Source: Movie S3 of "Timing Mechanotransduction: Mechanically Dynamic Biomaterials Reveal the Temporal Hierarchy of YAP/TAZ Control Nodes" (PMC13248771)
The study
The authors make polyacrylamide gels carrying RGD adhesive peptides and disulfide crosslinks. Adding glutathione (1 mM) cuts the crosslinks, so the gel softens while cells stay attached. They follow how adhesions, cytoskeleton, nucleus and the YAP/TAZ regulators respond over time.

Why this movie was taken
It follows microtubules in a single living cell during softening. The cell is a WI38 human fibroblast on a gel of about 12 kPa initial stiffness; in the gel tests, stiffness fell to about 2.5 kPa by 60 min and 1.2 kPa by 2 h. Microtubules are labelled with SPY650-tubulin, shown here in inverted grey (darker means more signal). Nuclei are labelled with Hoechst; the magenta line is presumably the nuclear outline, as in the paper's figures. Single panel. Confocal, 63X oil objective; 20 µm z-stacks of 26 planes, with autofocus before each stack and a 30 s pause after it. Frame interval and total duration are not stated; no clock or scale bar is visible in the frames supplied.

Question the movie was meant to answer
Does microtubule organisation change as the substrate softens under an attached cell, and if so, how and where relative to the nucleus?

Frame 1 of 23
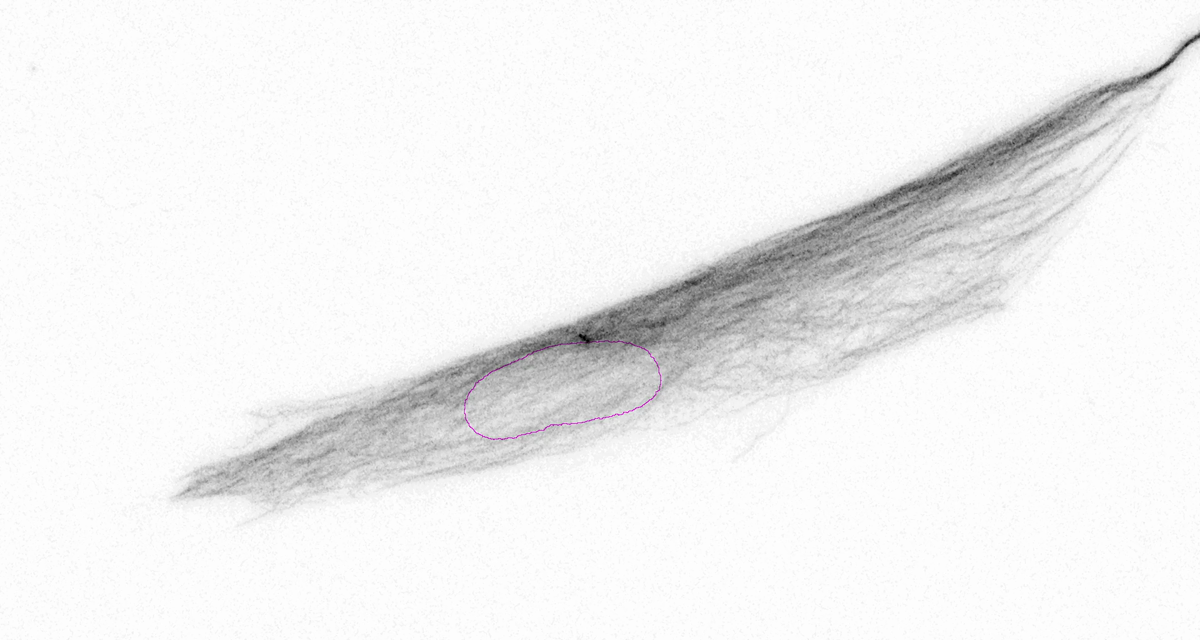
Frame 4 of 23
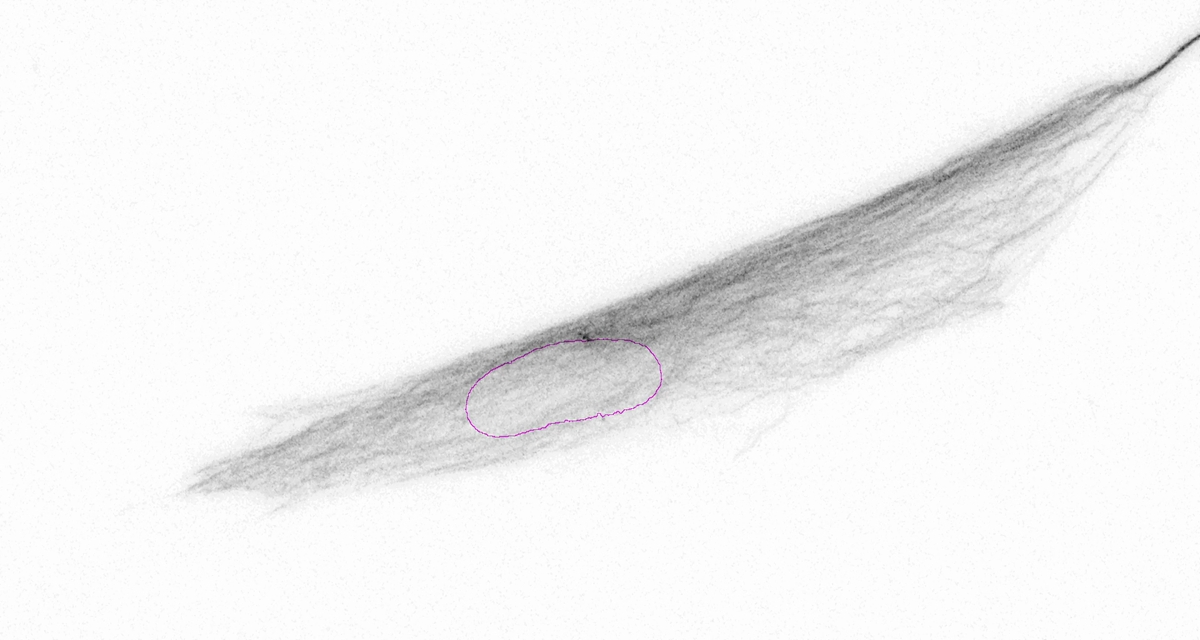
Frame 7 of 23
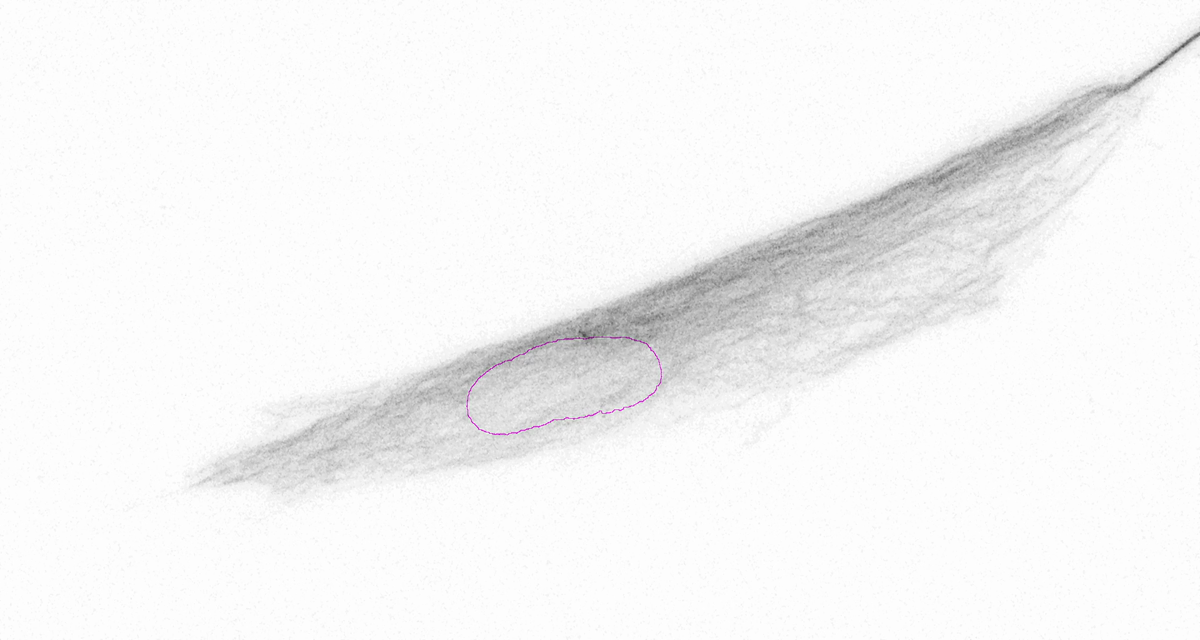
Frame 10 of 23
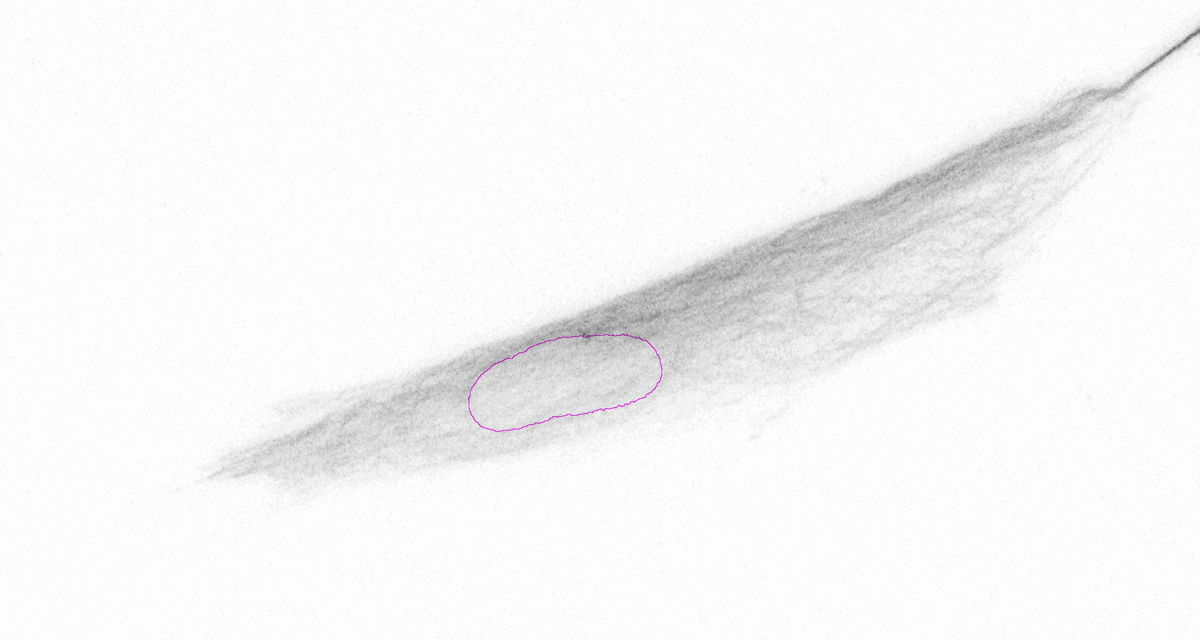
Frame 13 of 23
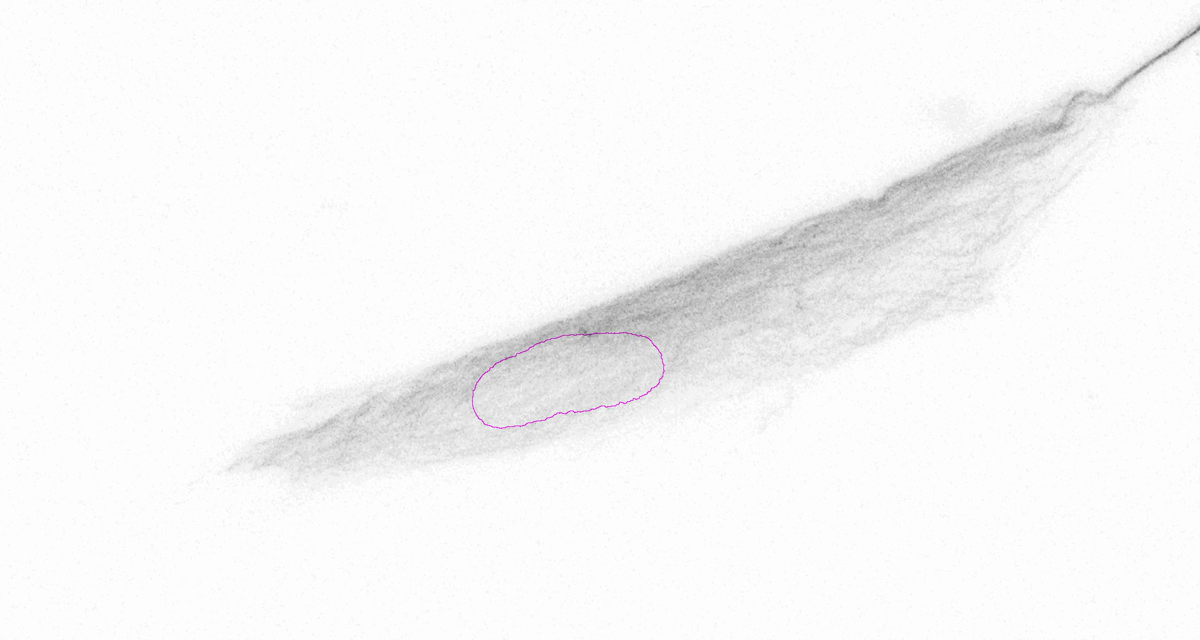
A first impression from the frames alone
Microtubules buckle where the cell shortens least and stay straight where it shortens most. Seen: from frame 1 to 18 the rear stretch beyond the nucleus loses more than half its length, yet its filaments stay roughly parallel and show no clear kinks. The longer front stretch loses only about a tenth over the same frames, yet it develops the S-kink, the notch and then ripples, which spread from the far end toward the nucleus. Passive compression by local shortening would predict the opposite. Inference: rear microtubules may shorten from their ends or slide, while the front bundle is held at both ends. Alternatively, rear microtubules may be pushed forward past the nucleus into the front bundle, so its buckles record force made elsewhere. The earlier notes treat buckling as a direct readout of local shortening.

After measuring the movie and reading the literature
Cell tail retracts without buckling; front folds
In the one cell filmed, as the gel softened the tail pulled in by more than half with no front-sized folds in its microtubules, while the bundle at the other end folded, most strongly at a spot that was itself strongly squeezed.

One cell in one movie (1 of 1) can be examined; the other two movies show no microtubules. The deciding tests, single z-planes, photomarks and EB3, cannot be run here, so every cause below is untested.

The first reader saw a paradox: the tail shortens most with straight microtubules, while the front shortens least yet buckles. The lengths are roughly right. The tail loses 20% by frame 14 and 57% by frame 18; the front loses 11% and 19%. Signal falls 62%, so waviness was compared with frame 1 dimmed and re-noised. Tail disorder rises no more than simple compression predicts (order 0.857 against 0.842 at frame 14); front disorder rises more (0.852 against 0.891). Later the tail is straighter than any model, and models with 5-pixel kinks are far more disordered. Path-length ratios are less decisive: late-tail values overlap models with small kinks. Front-sized coherent buckles are therefore unlikely in the tail; finer or vertical folding remains possible.

The paradox is weaker than it looked, because front shortening is uneven. The S-kink stretch is compressed 37% at frame 14 while the middle of the front hardly changes. At about 20% shortening, tail and distal front have the same small excess path length. So the largest front buckle lies where the cell is strongly squeezed.

Other measurements favour the reader. The far tail, at -31% in frame 12, gains much less disorder than the front at -32% (0.019 against 0.089). The notch appears with almost no local shortening. Across segments, shortening and disorder correlate weakly, and negatively at frame 20. Strain alone does not predict buckling, and in neither region do visible folds absorb most of the shortening.

The idea that tail microtubules are pushed past the nucleus and buckle the front is not supported for the early kinks: material at about 565-705 pixels barely moves before frame 14, when they already exist. A push may add to the late ripples; edge material does slip about 30 pixels past the nuclear border. The tail's share of tubulin falls from 17% to 9.5%, consistent with transport or loss.

Best reading, inferred: a bundle held at its end bends, and a loose, apparently released fan slides or disassembles. The paper uses this movie for MTOC loss and, in the passages and figures read, does not compare buckling with shortening. Contraction-driven buckling and microtubule loss in retracting rears are known; only the contrast within one cell is new. It is a modest lead.

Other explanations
1. Rear microtubules pushed past the nucleus cause the front buckles (first reader): not supported for the S-kink and notch; about 20% as a contribution to late ripples. Up to frame 14 material at 565-705 moved only about 5 px or less, and not consistently forward, while S-kink and notch formed. For it: edge material 17 px behind the nuclear outline at frame 1 lies about 15 px ahead of its rear border at frame 18, and forward motion reaches 530-740 as it ripples.
2. Rear end-depolymerisation as main rear mechanism (about 30%): fits falling rear signal and contour; against, rear texture converges along its length. EB3 or photomarks needed.
3. Rear buckling below resolution or in z (about 35%): not excluded; path ratios would allow small kinks. Coherent in-plane buckles of about 5 px are disfavoured by S.
4. Bleaching or motion blur hides kinks (about 10%): modelled kinks survive matched noise and smear.
5. The paradox is only an averaging effect (about 35%): explains the S-kink (front mean -11% hides -37%), not the notch or the matched-strain difference.

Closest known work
Nearest opened: PMC3187798 (passages): shows microtubules buckling at short wavelength after thrombin-induced contraction in endothelial cells and in beating heart cells. Same: contraction buckles microtubules. Differs: no retracting-tail contrast, no softening gel.
PMC7265309 (opened): dendritic cells, microtubules depolymerise at the retracting trailing edge. Same: retraction with microtubule loss. Differs: cell type, no strain or buckling measure.
PMC4657045 (opened): in vitro, buckling grows with compressive strain and its mode depends on linkage density. Not in cells.
PMC9283365 (opened): tensegrity model of contractility and buckling; theory.
PMC11697242 (opened): microtubule curvature in fibroblasts, constrained buckling discussed; no retraction.
PMC2063890 (Brangwynne 2006) could not be opened; known only as cited in checks.
Left as new: only the side-by-side contrast, in one cell, of a buckled end and an unbuckled, more shortened tail.

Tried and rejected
High-gain view saturated, discarded. Noise-only null suggested the rear became wavy; adding simple compression removed that. Rank correlations were weak or negative and do not support a general strain rule. Rear tracking after frame 14 hit the 30 px limit, redone with 80 px; one track (start 260) jumped and was ignored. Compressed models for frames 16-18 are crude: shortening is not uniform and the real tail is straighter than all of them. Tracking error was not measured with other window sizes, so strain values near zero at the notch are uncertain by several pixels (inference).

